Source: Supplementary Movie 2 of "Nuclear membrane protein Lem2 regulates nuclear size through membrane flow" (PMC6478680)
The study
The authors ask what sets the size of the nucleus relative to the cell in Schizosaccharomyces pombe. They compare wild type cells with cells lacking the inner nuclear membrane protein Lem2, with or without cerulenin, a drug that inhibits fatty acid synthetase and so reduces the membrane available to the cell.

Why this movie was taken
It is the untreated wild type control for the cerulenin timelapses. Wild type cells grow at 32 °C in a microfluidic chamber; ethanol, the drug's solvent, was added at -1 min. One field is shown in a single panel. Magenta is brightfield, showing the cells; green is Cut11-GFP, marking the nuclear envelope, shown as a maximum intensity projection. There are 61 frames, one every 5 min from 0 to 300 min, played at 6 frames per second. Scale bar 10 µm. No clock is visible in the frames.

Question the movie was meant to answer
How do the size and shape of the nucleus and the cell behave over time in wild type cells without the drug, as a reference for the other conditions?

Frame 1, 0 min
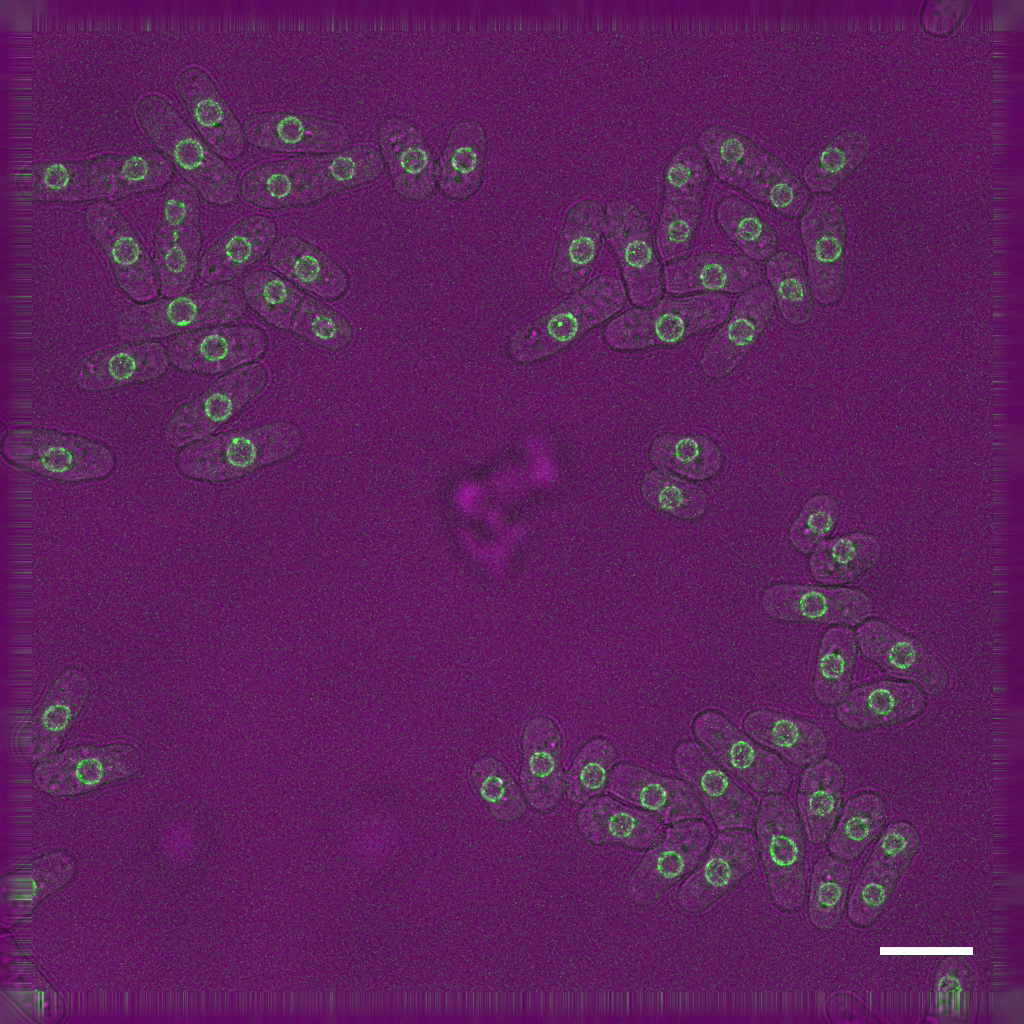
These fission yeast are rods that grow at their tips and divide across the middle, each normally carrying a single round nucleus near the cell centre. Cut11 is a transmembrane nucleoporin, so Cut11-GFP outlines the nuclear envelope as a beaded ring, the beads probably being nuclear pores or clusters of them. In other work on this yeast, nuclear volume stays a nearly constant fraction of cell volume, about 8%, as cells grow. Mitosis is closed: the envelope stays largely intact while the nucleus stretches into a dumbbell and splits, which requires extra membrane. The study asks how membrane supply and Lem2 help set this ratio. Here both Lem2 and fatty acid synthesis are intact and only solvent has been added, so this field gives the baseline.

The population is growing asynchronously. Short, probably newborn cells hold small nuclei, while long interphase cells hold larger ones, as expected if nucleus scales with cell. Several long cells contain two small, separated nuclei, having finished nuclear division but not yet cell separation. In one, Cut11 signal persists between the daughters, probably a remnant of the anaphase bridge. A bright spot in one long cell's large nucleus may be Cut11 gathering at the spindle pole body as mitosis begins. Nuclei are otherwise round and smooth, with no sign of solvent stress.

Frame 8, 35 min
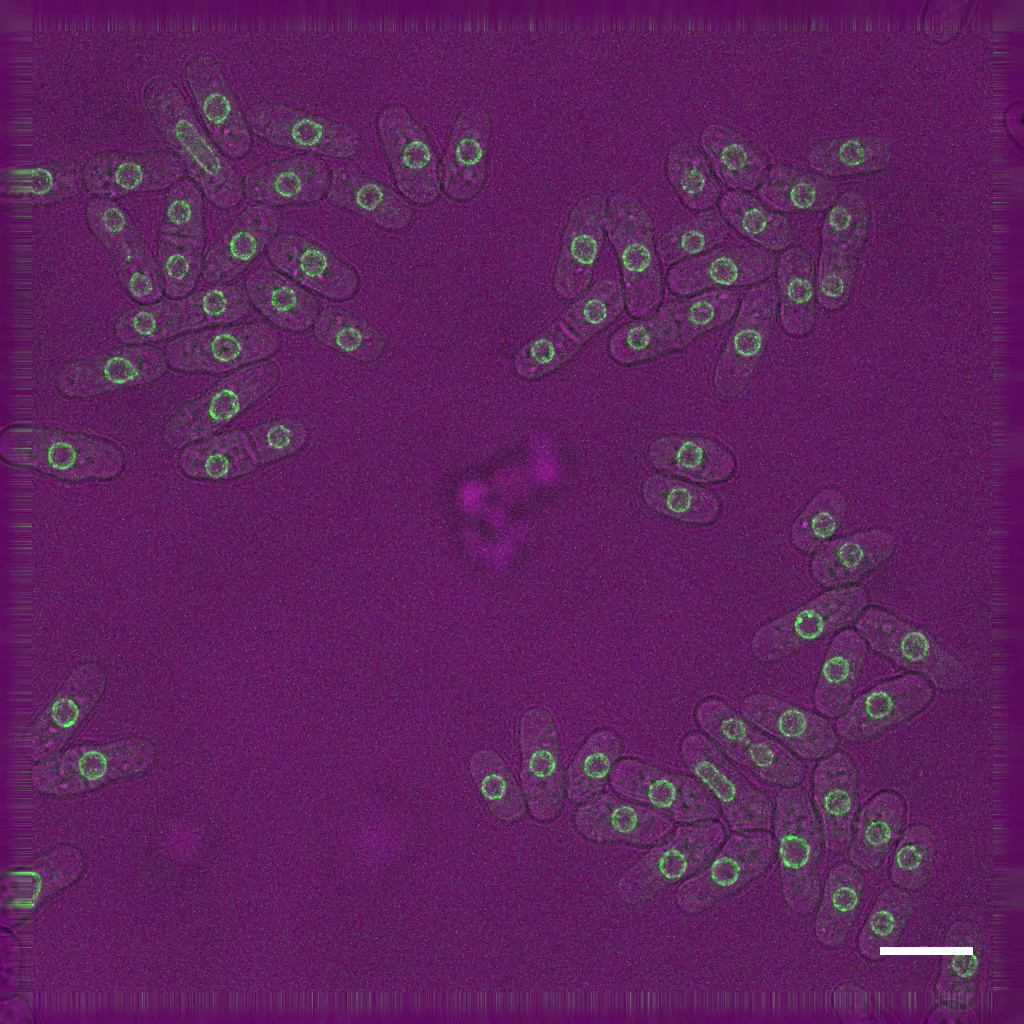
Mitosis runs quickly and cleanly here, while interphase cells lengthen and keep round nuclei. The long cell with the bright Cut11 spot had a stretched nucleus at 5 min, two nuclei by 10 min and a septum by now, supporting the earlier reading that Cut11 was gathering at the spindle pole body, where it helps anchor the pole in the envelope. Two other long cells followed the same order: spot, elongation, two round daughters. A cell in the lower right cluster now shows fresh spots, so it will probably divide next.

Elongation to separation takes only about 5–10 min, as the anaphase spindle probably pushes the poles apart. Two nuclei are now straight, symmetrical capsules, and a neighbour has just formed two small daughters. Splitting one sphere into two of the same total volume needs about 26% more surface, so these smooth shapes suggest that envelope membrane is sufficient. Several earlier binucleate cells have since separated into shorter cells with one small nucleus each.

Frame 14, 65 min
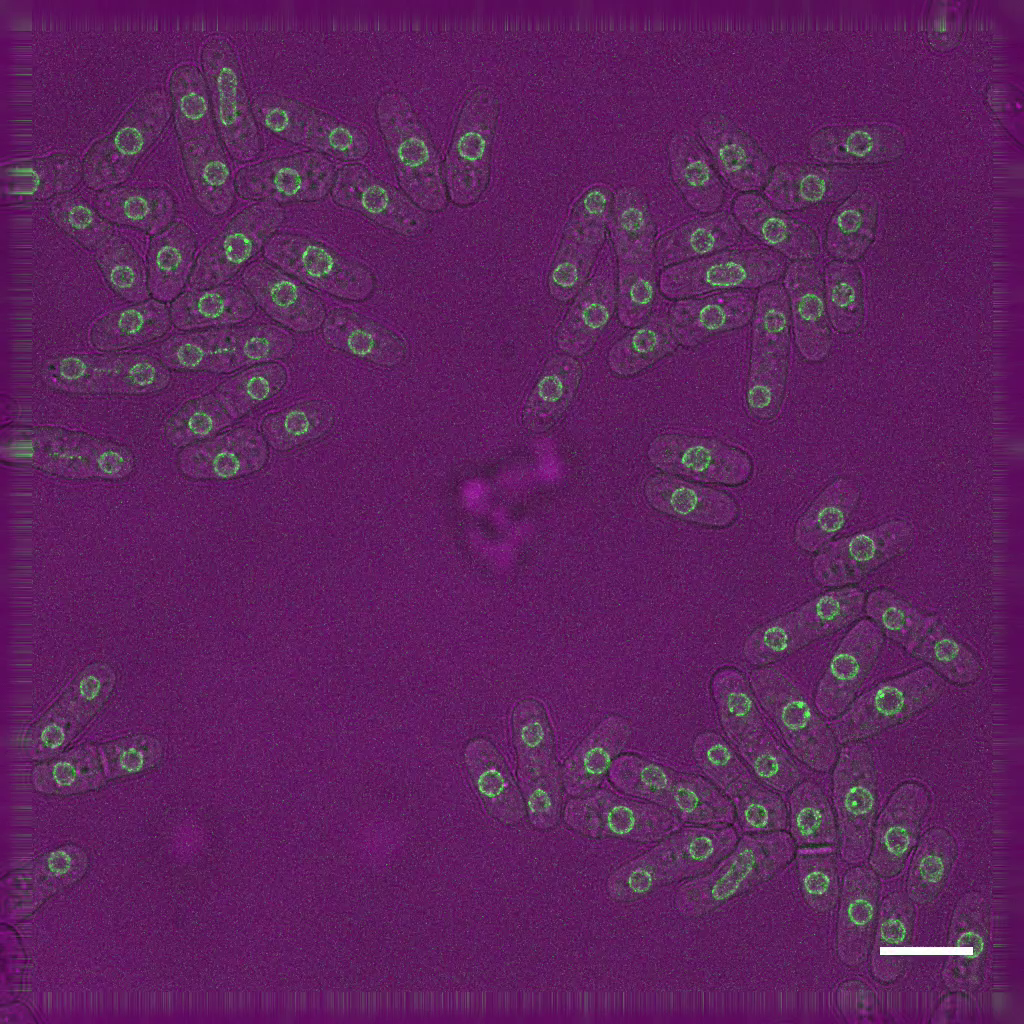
About twenty long cells enter or pass through mitosis in this interval, and the cell predicted to divide next does so: its spotted nucleus is a capsule at 45 min and two nuclei by 50. Its neighbour gives a fuller timetable: paired Cut11 spots at 40 min, a capsule at 50, daughters joined by a beaded thread at 55, no thread by 60, and a septum now.

Several cells show such threads, supporting the earlier bridge reading: the envelope is probably drawn into a thin tube around the spindle, which is not labelled here, and still carries some Cut11. In other work, pore complexes in this midregion are dismantled and the membrane opens there, which triggers spindle disassembly (PMC11148042); the bridge's brief life here fits.

Each mother nucleus becomes two smaller, smooth, similar-sized ones, so the nuclear volume is shared evenly. Newly separated cells keep one small nucleus each, while undivided cells lengthen around round ones. Fresh spots mark the next cells entering mitosis.

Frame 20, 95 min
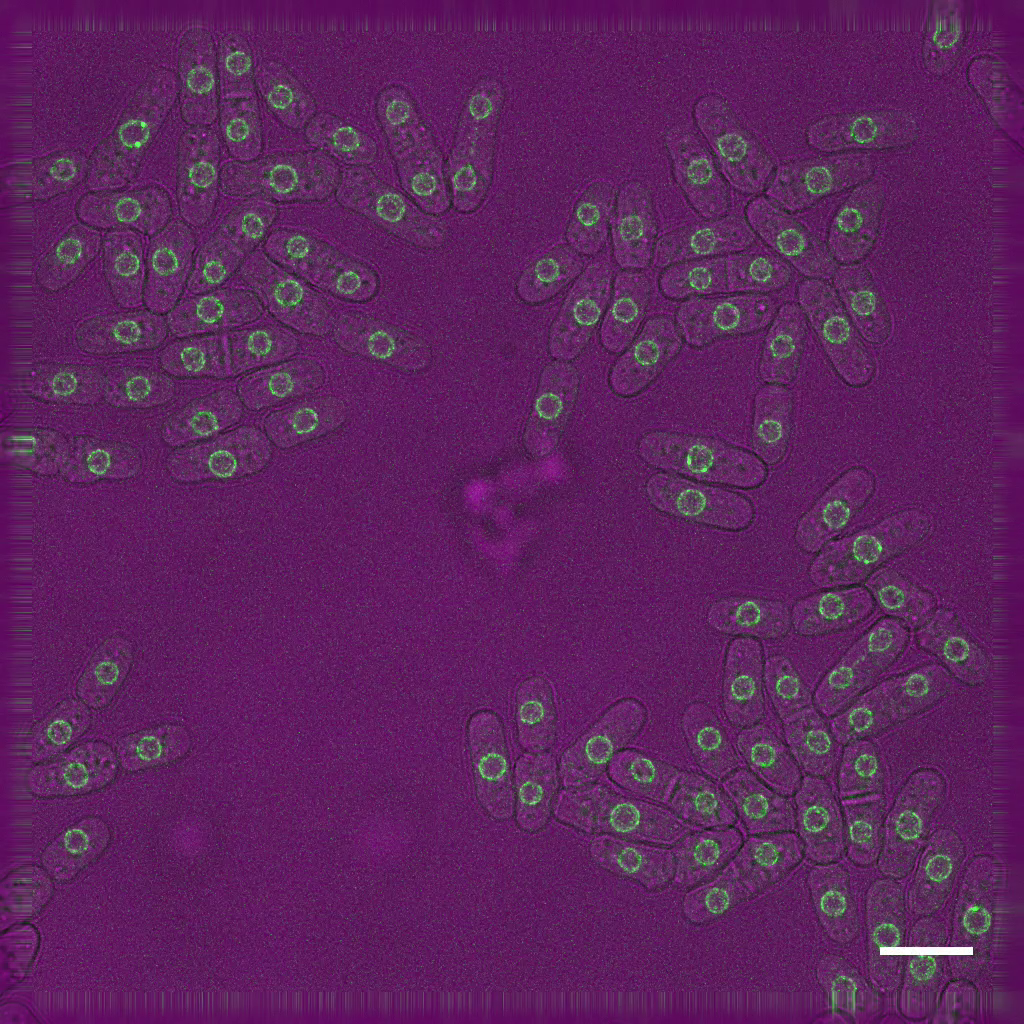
The cells with fresh spots at 65 min now divide, strengthening the spot-to-anaphase sequence. In the lower right cluster, one spotted nucleus is stretched at 70 min and becomes two daughters joined by a thread at 75; the thread is gone by 80. Its two spotted neighbours are capsules at 75 min and split by 80. Another long cell there shows spots at 85 min and two daughters by now.

Nuclear division is much faster than cell division. In the first cell, a septum is clear only by 90 min, and its halves are still attached. The actomyosin ring and septum machinery probably need this time to constrict the cell and build wall. Pairs already binucleate at 65 min have meanwhile separated, each daughter keeping one round nucleus.

Undivided cells keep elongating: the isolated pair at the field's centre is visibly longer, with nuclei still smooth and central. One of these nuclei now carries bright Cut11 foci, so that cell is probably entering mitosis. Size and shape control still look undisturbed by solvent.

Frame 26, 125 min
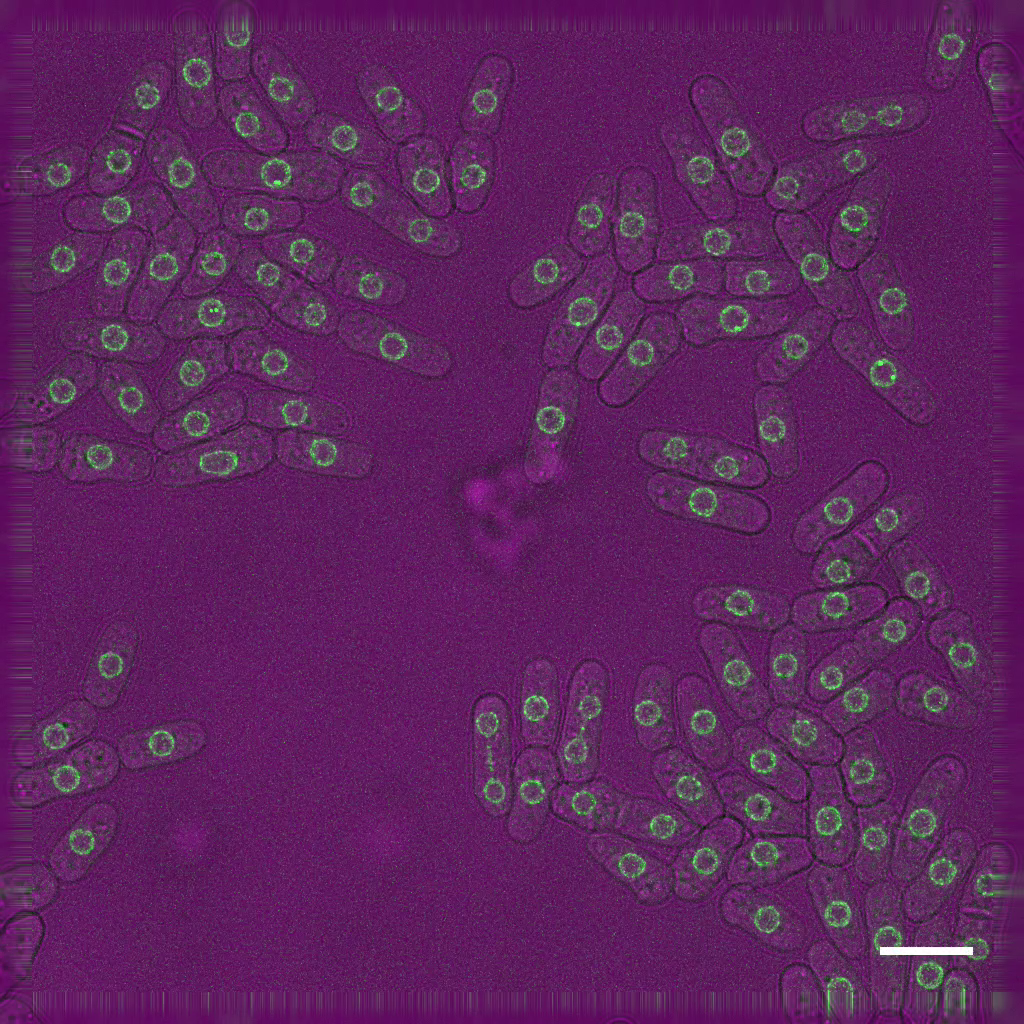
Mitosis keeps repeating on the same short schedule, while cell separation lags well behind. The central cell with bright Cut11 foci did enter mitosis: its nucleus is a capsule at 100 min and two daughters by 105, while its neighbour remains in interphase with one round nucleus and keeps lengthening. In the lower right cluster, a nucleus spotted at 95 min divides by 105 min; a septum first crosses that cell faintly at 115 and is dense by 125. Wall building therefore starts about 10 min after the nucleus splits, but ring constriction and wall synthesis then take longer than nuclear fission did.

Two neighbouring cells now show the bridge at different lengths. In one, the daughters remain close, joined by a thread with a bright bead. In the other, a capsule only 5 min earlier, they lie near opposite ends with Cut11 beads strung between them, as if spindle elongation has drawn the envelope into a long tether.

Earlier binucleate pairs have separated, each new cell keeping one small, round nucleus. New spots and a capsule mark the next divisions, so membrane supply still appears to meet repeated demand.

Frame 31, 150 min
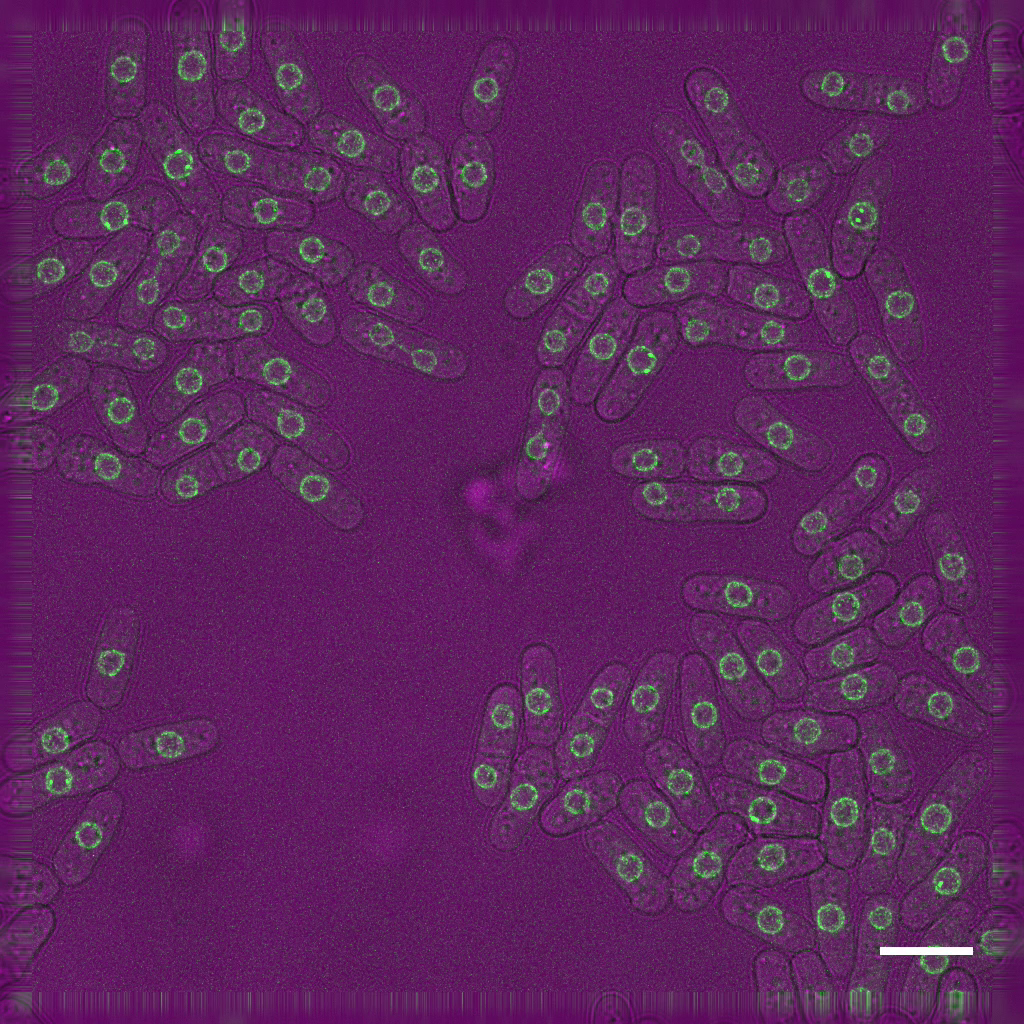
Nuclear divisions keep following the same timetable, and one cell now shows the daughters being repositioned afterward. In the cell with the bright bead on its bridge at 125 min, the daughters are about 8 µm apart at 130 min; the tether then fades and they drift back to about 5.5 µm. With the spindle presumably gone, cytoplasmic microtubules probably move each nucleus toward the middle of its future cell. Not every pair returns this far.

In the isolated central pair, the cell that lagged shows bright Cut11 foci at 130–135 min, a capsule at 140 and daughters joined by beads at 145, about 40 min after its neighbour. Neighbours therefore share conditions but not mitotic timing. The earlier divider has split into two cells with newly rounded ends by 145 min, 40 min after its nucleus divided.

At least five cells now carry bridges and several others bright spots. Daughters remain round and similar in size, so envelope supply still appears adequate without drug.

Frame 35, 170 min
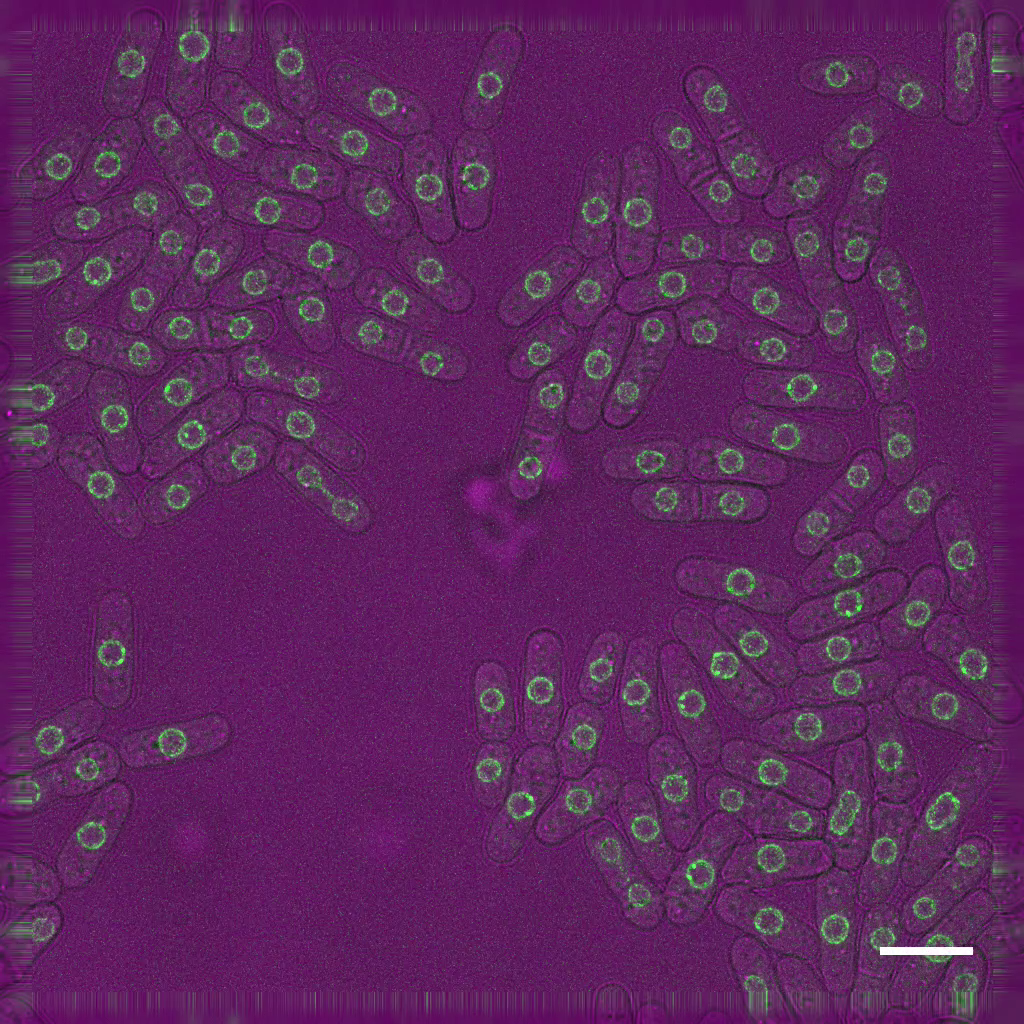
Mitosis again turns over a large group of cells, and the lower right cluster shows how the envelope is reshaped. A nucleus with a bright Cut11 focus at 150 min is a straight capsule at 160, longer but narrower than the original sphere. By 165 it is two daughters with Cut11 beads between them, and by 170 the beads have gone. The narrowing suggests that volume is roughly conserved while surface area rises, probably using membrane stored in or newly made by the connected ER. Three nearby cells are staggered behind it: one has a beaded bridge, one a bent, waisted nucleus, one an oval.

Wall building follows more slowly. The later divider of the central pair has a septum by 155 min but remains undivided at 170. Two cells with bridges at 150 now have septa between well-spaced nuclei. Several older binucleate cells have separated, each half keeping one small, round nucleus.

At least four more cells in the cluster have gained bright Cut11 foci and will probably divide next. Interphase nuclei stay round, so the baseline holds.

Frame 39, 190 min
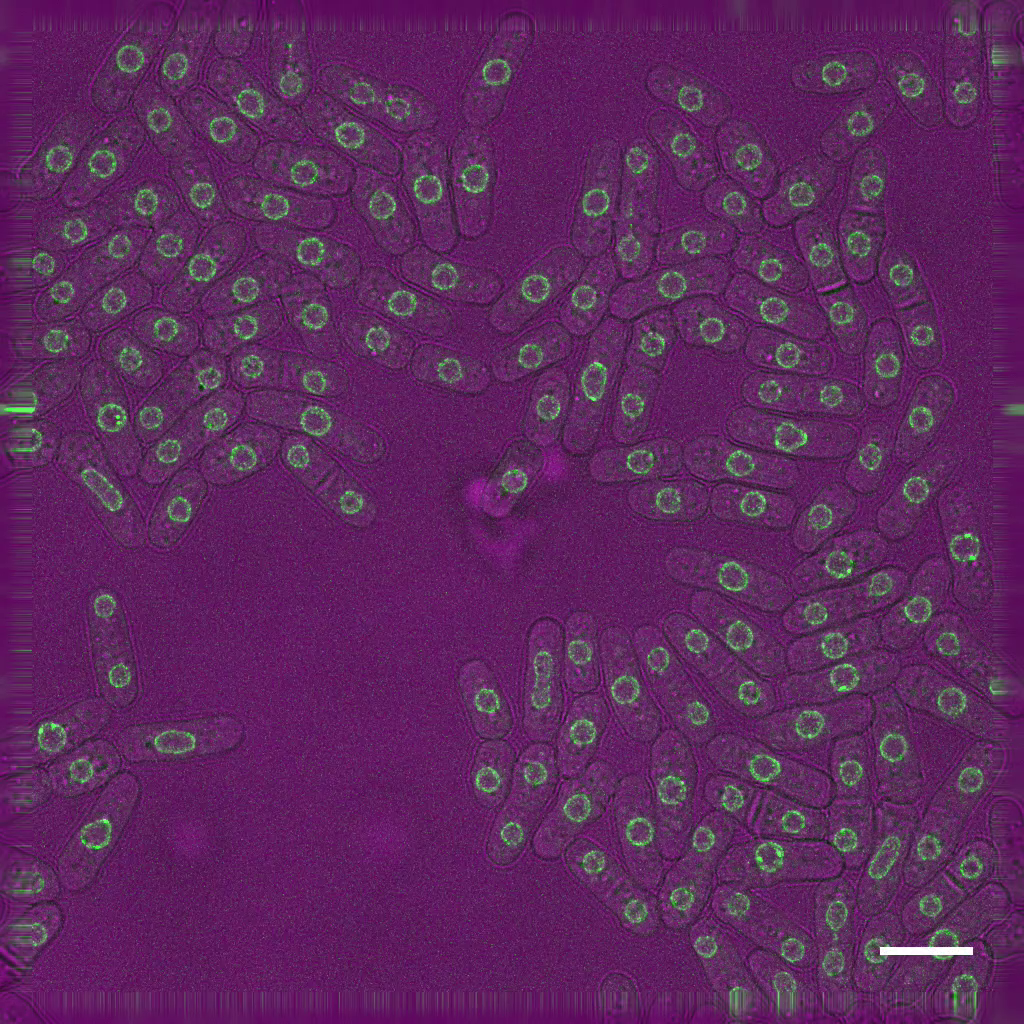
Mitosis sweeps through the cells that carried Cut11 foci at 170 min, so the foci again predict division. In the lower right cluster, five such cells all divide, with similar shapes but slightly different timing. One nucleus is a capsule at 175 min and two daughters with beads between them at 180. Its neighbour is waisted at 180, beaded at 185 and fully separated now. The nucleus changes from sphere to daughters within about 10 min, which fits a spindle driving elongation inside a closed envelope rather than slow growth of the nucleus.

Another cell there gains bright foci within its nuclear outline by 185 min, probably spindle pole bodies on the upper or lower surface, projected onto the nucleus.

The later divider of the central pair had separated by 175 min, 30 min after nuclear division, somewhat sooner than its neighbour. Two septated pairs in the upper right group have also parted.

One long cell just above the central pair's descendants now has a small bulge on its nucleus. It is not alone: two nuclei in the lower right cluster were angular or bulged beside bright Cut11, one at 180 and one at 185 min, and each was two bridged daughters 5 min later. Microtubules of a forming spindle may be pushing as mitosis begins. Interphase nuclei stay mostly round, so the baseline holds.

